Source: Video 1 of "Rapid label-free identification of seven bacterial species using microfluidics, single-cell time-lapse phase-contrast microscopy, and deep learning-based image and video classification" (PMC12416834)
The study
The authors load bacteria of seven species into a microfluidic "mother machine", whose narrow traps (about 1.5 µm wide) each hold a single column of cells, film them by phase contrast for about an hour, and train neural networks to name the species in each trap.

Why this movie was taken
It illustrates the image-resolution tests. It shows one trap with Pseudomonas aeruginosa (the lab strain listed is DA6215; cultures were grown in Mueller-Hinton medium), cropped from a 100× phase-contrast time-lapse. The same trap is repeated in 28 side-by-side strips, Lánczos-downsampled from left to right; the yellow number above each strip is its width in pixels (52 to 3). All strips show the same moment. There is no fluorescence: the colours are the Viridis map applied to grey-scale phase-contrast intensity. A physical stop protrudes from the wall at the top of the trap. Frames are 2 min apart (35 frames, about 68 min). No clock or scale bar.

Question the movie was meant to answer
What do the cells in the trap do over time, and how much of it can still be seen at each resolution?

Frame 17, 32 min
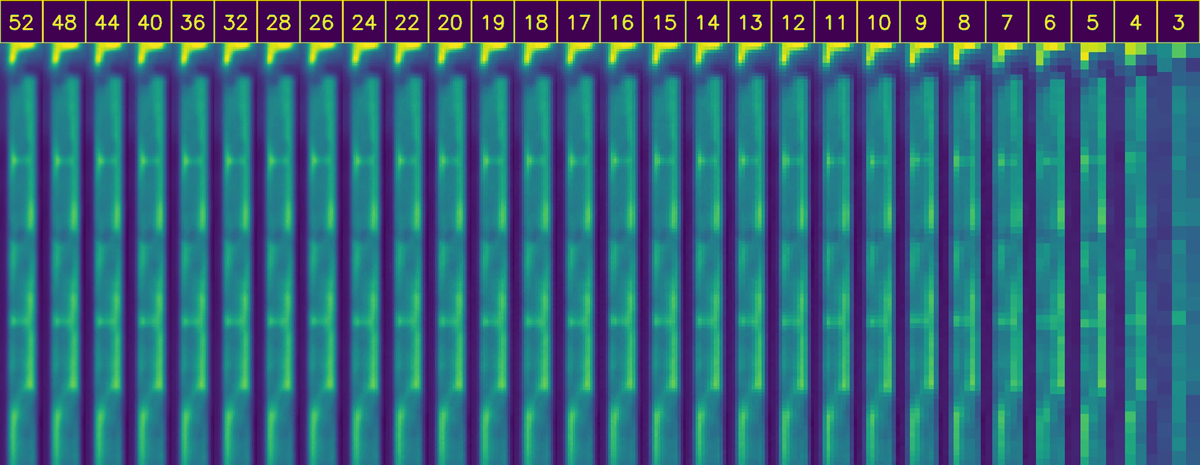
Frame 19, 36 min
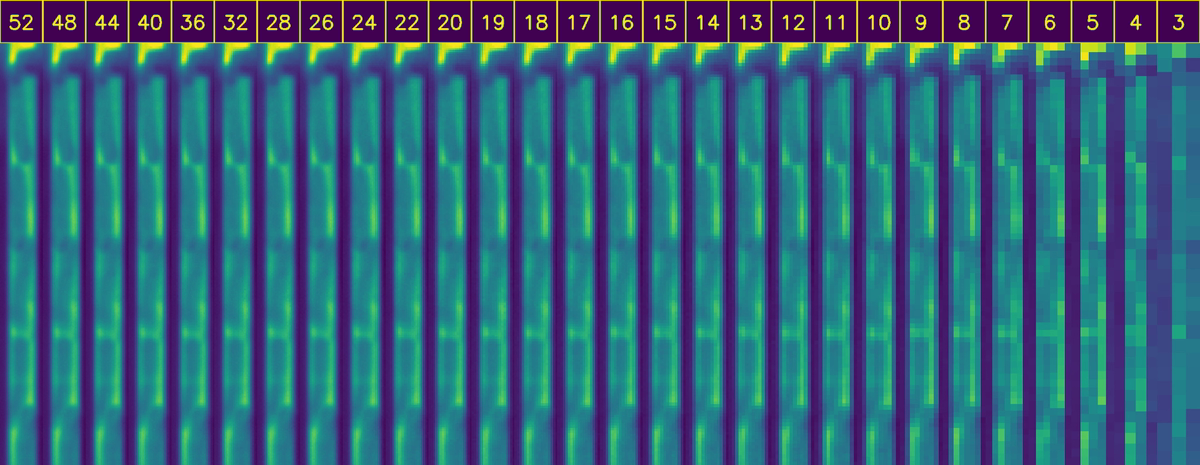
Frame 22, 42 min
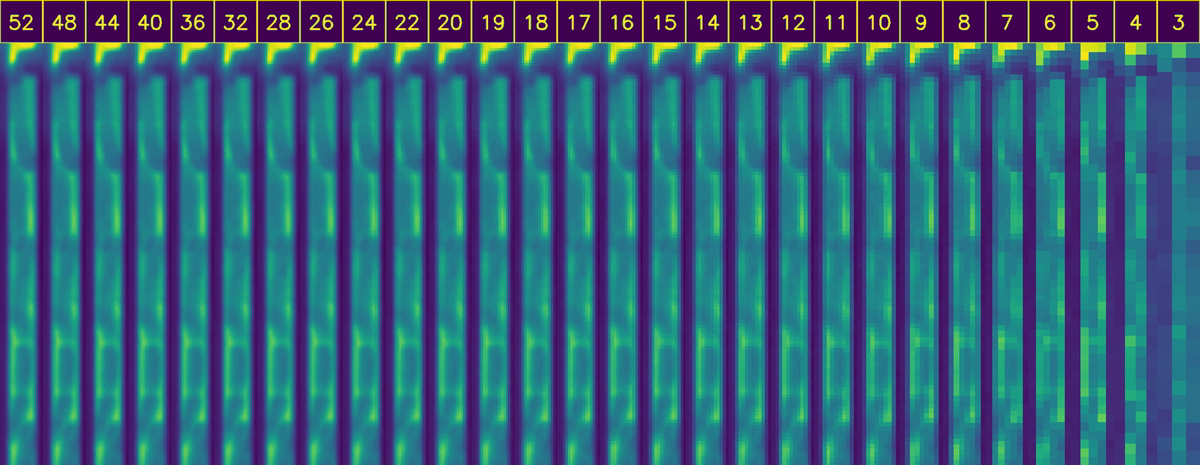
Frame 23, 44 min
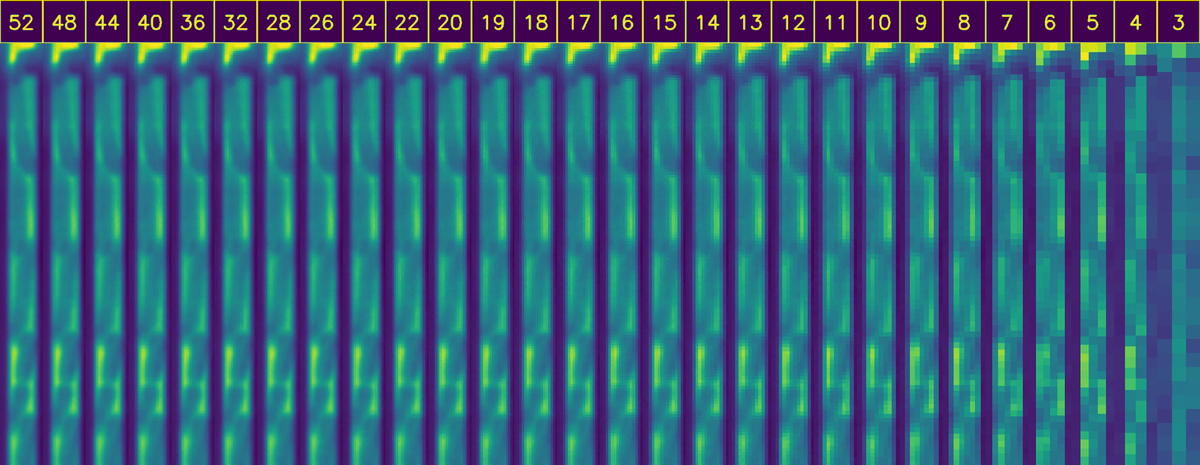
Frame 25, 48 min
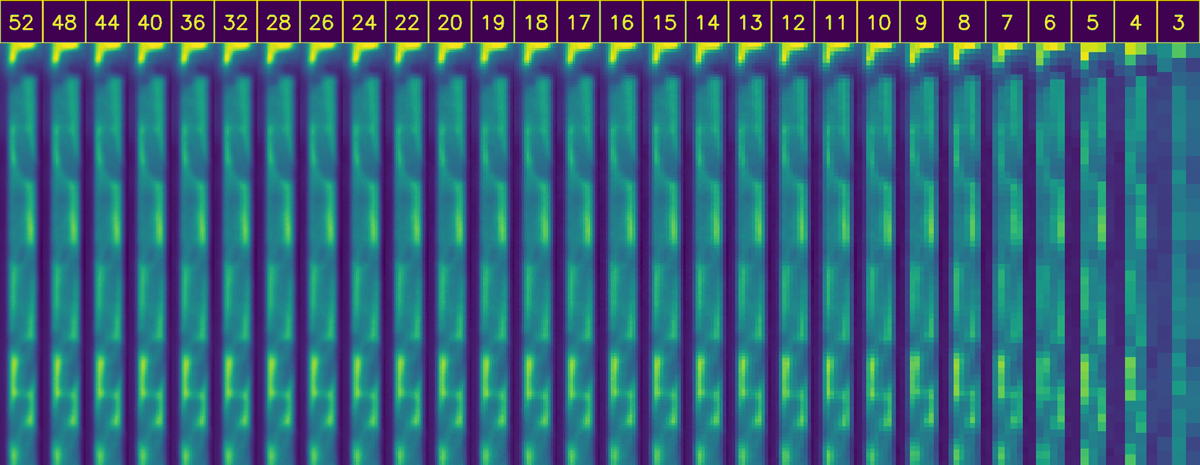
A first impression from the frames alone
Cells beyond a fresh division move back toward the stop as the sisters slip, while the innermost cell keeps growing. Seen: at 36-38 min the contact between the two pairs steps back as the innermost sisters slip, while the older middle line stays about level. At 42-44 min, as the middle sisters change from square to slanted, the outer sister's new line and the outer slanted contact both move back, more clearly than at 38 min. Outward motion then resumes. Established: a rod column blocked at one end should only push outward. Inference: the column may store axial compression that a square septum carries until its last shared wall is cut. Each new pair of poles would then act as a yield point. A backward pressure pulse or flow in the chip could also do this, but the recoil begins at the slipping contact rather than involving the whole column.

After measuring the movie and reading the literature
Bacterial column sometimes steps backward when sisters slip
In two of three abrupt slips between newly divided rod-shaped bacteria in narrow traps, the cells farther out moved back together by about half a micrometre while the innermost cells stayed put or were untrackable, but both cases fall in the same two minutes of two movies, so a shared outside trigger is not excluded.

Not shown, first: no flow was measured, there is no zero-flow control, a slip-aligned average over many traps could not be made, and both recoils that coincide with a slip fall in the same two minutes of two movies. Part of the observation also failed its timing test.

In this Pseudomonas trap the cells normally move only outward. At 42-44 min the middle sisters snap from square to slanted, and in that step the outermost tracked cells move back 8 px instead of advancing 7, a shift of about -0.6 µm, while inner cells are almost unaffected. This is real: the stop is fixed and the shift is about six times the scatter. The earlier event is different. Outer cells fall short by 0.2-0.3 µm at 36-38 min, and those nearest retreat, but the innermost sisters had slipped at 32-34 min with the outer cells advancing normally. So it is not locked to that slip; an older contact may have moved.

I then followed seven fresh contacts in four movies, chosen by hand. Three slipped abruptly. Two of the three recoiled: the Pseudomonas middle pair and an E. coli inner pair, whose outer column shifted uniformly by about 0.5 µm. The others tilted gradually or hardly at all, without retreat at their main tilt. A scan of the four traps found ten outer shortfalls, only two at abrupt fresh slips, and about as many forward excursions. A P. mirabilis trap stepped back with no contact change. Contacts therefore slide in both directions, and division is only one occasion.

The reader's stored compression predicts motion on both sides and a shift fading outward. The Pseudomonas event is one-sided and the outer shifts are uniform, which fits a column held in by an outside load. The stop lets fluid pass and medium is supplied under pressure, so drag towards the stop is a plausible load; its direction is inferred. A common pulse tripping both contacts stays possible, although K. pneumoniae and P. mirabilis advanced normally then and wide-field candidates are asynchronous.

The source paper does not discuss this in the text, figures and letters examined. The nearest opened paper, PMC5938360, reports compression and sudden outward release in jammed columns. What remains new is two inward steps, in one P. aeruginosa and one E. coli trap. The decisive test is a slip-aligned average over the deposited traps, including other pressures.

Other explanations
1. Chip-wide pulse or handling event that trips ready contacts, about 25%. For: S1 and S2 recoil in the same 2-min step out of 34 (chance coincidence about 1 in 34). Against: S3 and S6 advance normally then, inner S1 cells do not move, and S9 candidates are asynchronous, at most 3 per frame. Whether S1-S7 share a chip is not stated.
2. Stored elastic compression released at the cut (the reader's idea), about 10%. Predicts two-sided motion and an outer shift fading with distance; S1 is one-sided (up to 0.08 µm inner advance) and shifts are uniform. Not excluded: compression is known in jammed columns (PMC5938360).
3. General two-way sliding of old and new contacts, unrelated to division, about 10% as the whole account. Fits 10 shortfalls and 12 forward excursions, and probably the 36->38 and P. mirabilis 24->26 steps.
4. Active sister attraction, about 4%. Would not by itself move cells beyond the pair.
5. Focus or registration, about 1%.

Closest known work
PMC5938360 (opened): E. coli in dead-end channels; friction compresses the column and sudden release lengthens cells. Same: loaded column, sudden release. Differs: outward release after long jamming, not tied to sister separation. Nearest opened paper.
PMC2818839 (opened): E. coli daughters slide side by side after division on agar. Same: sisters lose end-to-end alignment. Differs: open surface, no displaced column.
PMC9584937 (opened): parent chip, constriction and pressures; passages read do not mention slips.
PMC4999543 and PMC13506060 (abstract openings only): mechanical daughter separation in Actinobacteria; buckling of growing chains in liquid crystal.
Left as new: a one-step inward shift of about 0.5 µm of the outer column at an abrupt fresh-sister slip, seen in 2 events, one P. aeruginosa and one E. coli trap.

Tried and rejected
Registration error. First S9 detection: 223 events, mostly aliasing and empty-trap junk, discarded. Stricter S9 detector: 38 candidates in 14 traps, some pattern changes rather than motion (e.g. trap 430 frame 16, tip still advancing); used only for asynchrony, species not assigned. My earlier claim that both S1 events accompany fresh slips was dropped after the slant index put the inner slip 4 min before the 36->38 step.
Adverse measurements: S1 inner slip without recoil; 8 of 10 shortfalls without an abrupt fresh slip among followed contacts; S6 24->26 recoil with slant unchanged, including -0.10 to -0.17 µm in the innermost windows; gradual tilts (S2 middle, S3 inner, S6 second) without retreat, though S6 second's largest step at 30->32 has a -0.17 shortfall; shared frame pair; 6->8 min forward jump of +0.71 µm in S1 unexplained; S2 inner-side windows untrackable. Contacts in a check were seeded by hand and not blinded; later and outermost contacts were not followed.

